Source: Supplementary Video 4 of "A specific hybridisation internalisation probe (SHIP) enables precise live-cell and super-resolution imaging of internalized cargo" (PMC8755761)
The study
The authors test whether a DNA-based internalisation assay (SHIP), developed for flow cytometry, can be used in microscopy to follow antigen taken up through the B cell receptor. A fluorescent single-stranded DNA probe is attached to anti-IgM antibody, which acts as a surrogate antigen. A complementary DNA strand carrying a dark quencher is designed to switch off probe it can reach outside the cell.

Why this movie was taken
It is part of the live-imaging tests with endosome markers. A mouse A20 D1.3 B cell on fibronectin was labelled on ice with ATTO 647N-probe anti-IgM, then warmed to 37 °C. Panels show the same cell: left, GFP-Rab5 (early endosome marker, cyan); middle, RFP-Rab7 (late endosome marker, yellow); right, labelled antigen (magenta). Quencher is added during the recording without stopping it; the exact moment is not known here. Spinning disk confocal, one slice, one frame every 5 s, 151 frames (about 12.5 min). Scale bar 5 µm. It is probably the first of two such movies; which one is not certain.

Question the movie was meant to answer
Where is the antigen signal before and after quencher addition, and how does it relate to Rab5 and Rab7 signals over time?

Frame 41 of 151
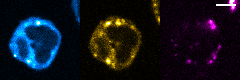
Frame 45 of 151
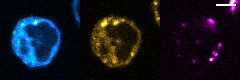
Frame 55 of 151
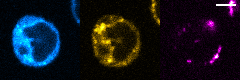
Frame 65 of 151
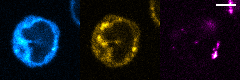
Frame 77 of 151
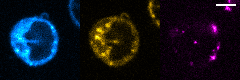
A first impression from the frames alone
Antigen-bearing Rab7 compartment lodged deep in a nuclear invagination. Seen: a shallow nuclear notch becomes a narrow strip reaching well into the nuclear profile (clear at frames 73-87 and 112-129). A Rab7 dot or streak lies along it, and a nearly stationary antigen spot matches that Rab7 signal for about a minute at frames 65-77 and again later. By frames 150-151 compact Rab5 also sits there. Established: late endosomes in nuclear-envelope invaginations have been described in other cell types, with Rab7-linked tethering. Inference: a B cell may hold a BCR cargo endosome in such a cleft, either by tethering or because the centrosome sits nearby. This could be a processing site, a signalling site, or simple physical trapping. A cleft between nuclear lobes cut by a single slice would look the same.

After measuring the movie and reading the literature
Antigen compartment sits in a nuclear groove
In one B cell, a small Rab7-marked compartment carrying swallowed antigen is seen for minutes in a narrow groove of the nucleus, brightening and fading together with the groove, and at the end of the movie such a compartment slides out.

What cannot be tested comes first. There is one cell, one slice, no nuclear-envelope or centrosome label and no perturbation. So location can be judged, but not tethering, function or the cause of the groove's change. Of five other movies opened, none shows a lone spot in a narrow cleft, and only two could have.

In this cell the first reader's observation holds. A small antigen spot sits near the middle of the nuclear profile at 52 linked points in frames 43-97 and 43 in frames 107-149. Rab7 is locally high at the spot in 83 of 83 frames tested, though these windows leave out frames 91-110, where it fades. Most equally bright Rab7 spots elsewhere carry little antigen, so bleed-through is unlikely. Cytosol in the strip also raises local contrast, since Rab5 is high there too, but Rab7 contrast is over twice that of mostly cytosolic GFP-Rab5. Before about frame 64 the match is looser, 0.5 µm against 0.25 µm later.

The groove appears to deepen from about 1 to over 3 µm. Rab5, Rab7 and antigen contrast in the strip rise and fall together (Rab7-antigen rho 0.77, shift-null 95th percentile 0.25), all fading at frames 93-107 and returning by 111. The antigen was central before the strip was clear. This favours a groove and its contents moving through the slice. Against that, whole-cell sharpness and antigen did not change with it, so the nucleus would have to tilt locally, which was not measured. Real deepening remains possible. Because of the gap, it is not shown that one vesicle is followed throughout.

In the last frames antigen, Rab7 and compact Rab5 share one pixel (149-151) and move about 1.75 µm in 15 s outward: one exit event. Other antigen spots are as long-lived with only slightly larger steps. Nothing here requires a tether, and the exit argues against permanent trapping.

The source paper says antigen vesicles cluster in the nuclear groove at 15-45 minutes and join Rab7 endosomes near the nucleus. Fig. 4A uses this cell but ends at 21:30, about frame 38. Another paper shows that the B-cell groove houses the MTOC, gathers lysosomes and changes depth on activation. Rab7 endosomes in nuclear invaginations are known in HeLa and activated T cells carrying virus.

Verdict: a real observation at a known location. What is left as new is one live example of the stay and exit.

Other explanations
1. Rab7-ER (VAP-A/ORP3) tethering in a true tubular invagination, about 9%. For: long central dwell, Rab7 streak, published in HeLa and activated T cells. Against: ordinary mobility and departure at frames 148-151; such invaginations are rare in uninfected activated T cells. Untested: no tether marker.
2. The endosome or its microtubules actively deepen the groove, about 10%. For: depth and markers rise together at 65-85 and from 109, without a whole-cell focus change. Against: joint disappearance and return at 93-111. Cause and effect not separable.
3. Vesicle above or below the nucleus, no cleft, about 5%. For: weak offset Rab7 before frame 64. Against: thin strip continuous with the cytoplasm in both Rab channels. Not excluded without z.
4. Bleed-through or noise, about 1%. Against: most Rab7 spots as bright carry little antigen.

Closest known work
NEAREST, both opened. PMC8755761 (source): antigen vesicles cluster in the nuclear groove at 15-45 min and colocalise with Rab7; same cells and assay; a single compartment's dwell and exit not described. PMC8863768 (passages): activated B cells turn and resize the nuclear groove, where the MTOC sits and lysosomes accumulate; depth measured; immobilised antigen, fixed lysosome data, no single antigen vesicle followed in the passages read.
LEFT AS NEW: one live example of an antigen+Rab7 compartment in a narrow part of the groove, with minutes-long presence and one exit.
PMC10415338 (opened, passages): Rab7+ late endosomes carrying HIV-1 promote nuclear invaginations via VAP-A/ORP3/Rab7 in HeLa and activated CD4 T cells; same marker and geometry, other cargo, mechanism untested here.
PMC9468668 (opened, passages): A20 D1.3 perinuclear antigen compartments and Vti1b around the MTOC; no cleft in the passages read.
PMC5362417 (abstract only, not opened): Rab7+ late endosomes in nuclear envelope invaginations. PMC10649364 (not opened): Rab7 in B-cell antigen processing.

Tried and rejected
Bleed-through: rejected. Noise: rejected by the nuclear-area null; its antigen half is circular because the spot was chosen for being bright, and its Rab7 half is not matched for strip cytosol. Whole-cell focus or brightness change: not supported (rho 0.13 and -0.26), which also weakens a simple focus account of the groove. Special immobility: rejected. My tracker lost the spot at frame 151; a wider window corrected this in a check. Convex-hull depth is threshold-sensitive and merges other nuclear concavities late on, so it is not an exact strip length.

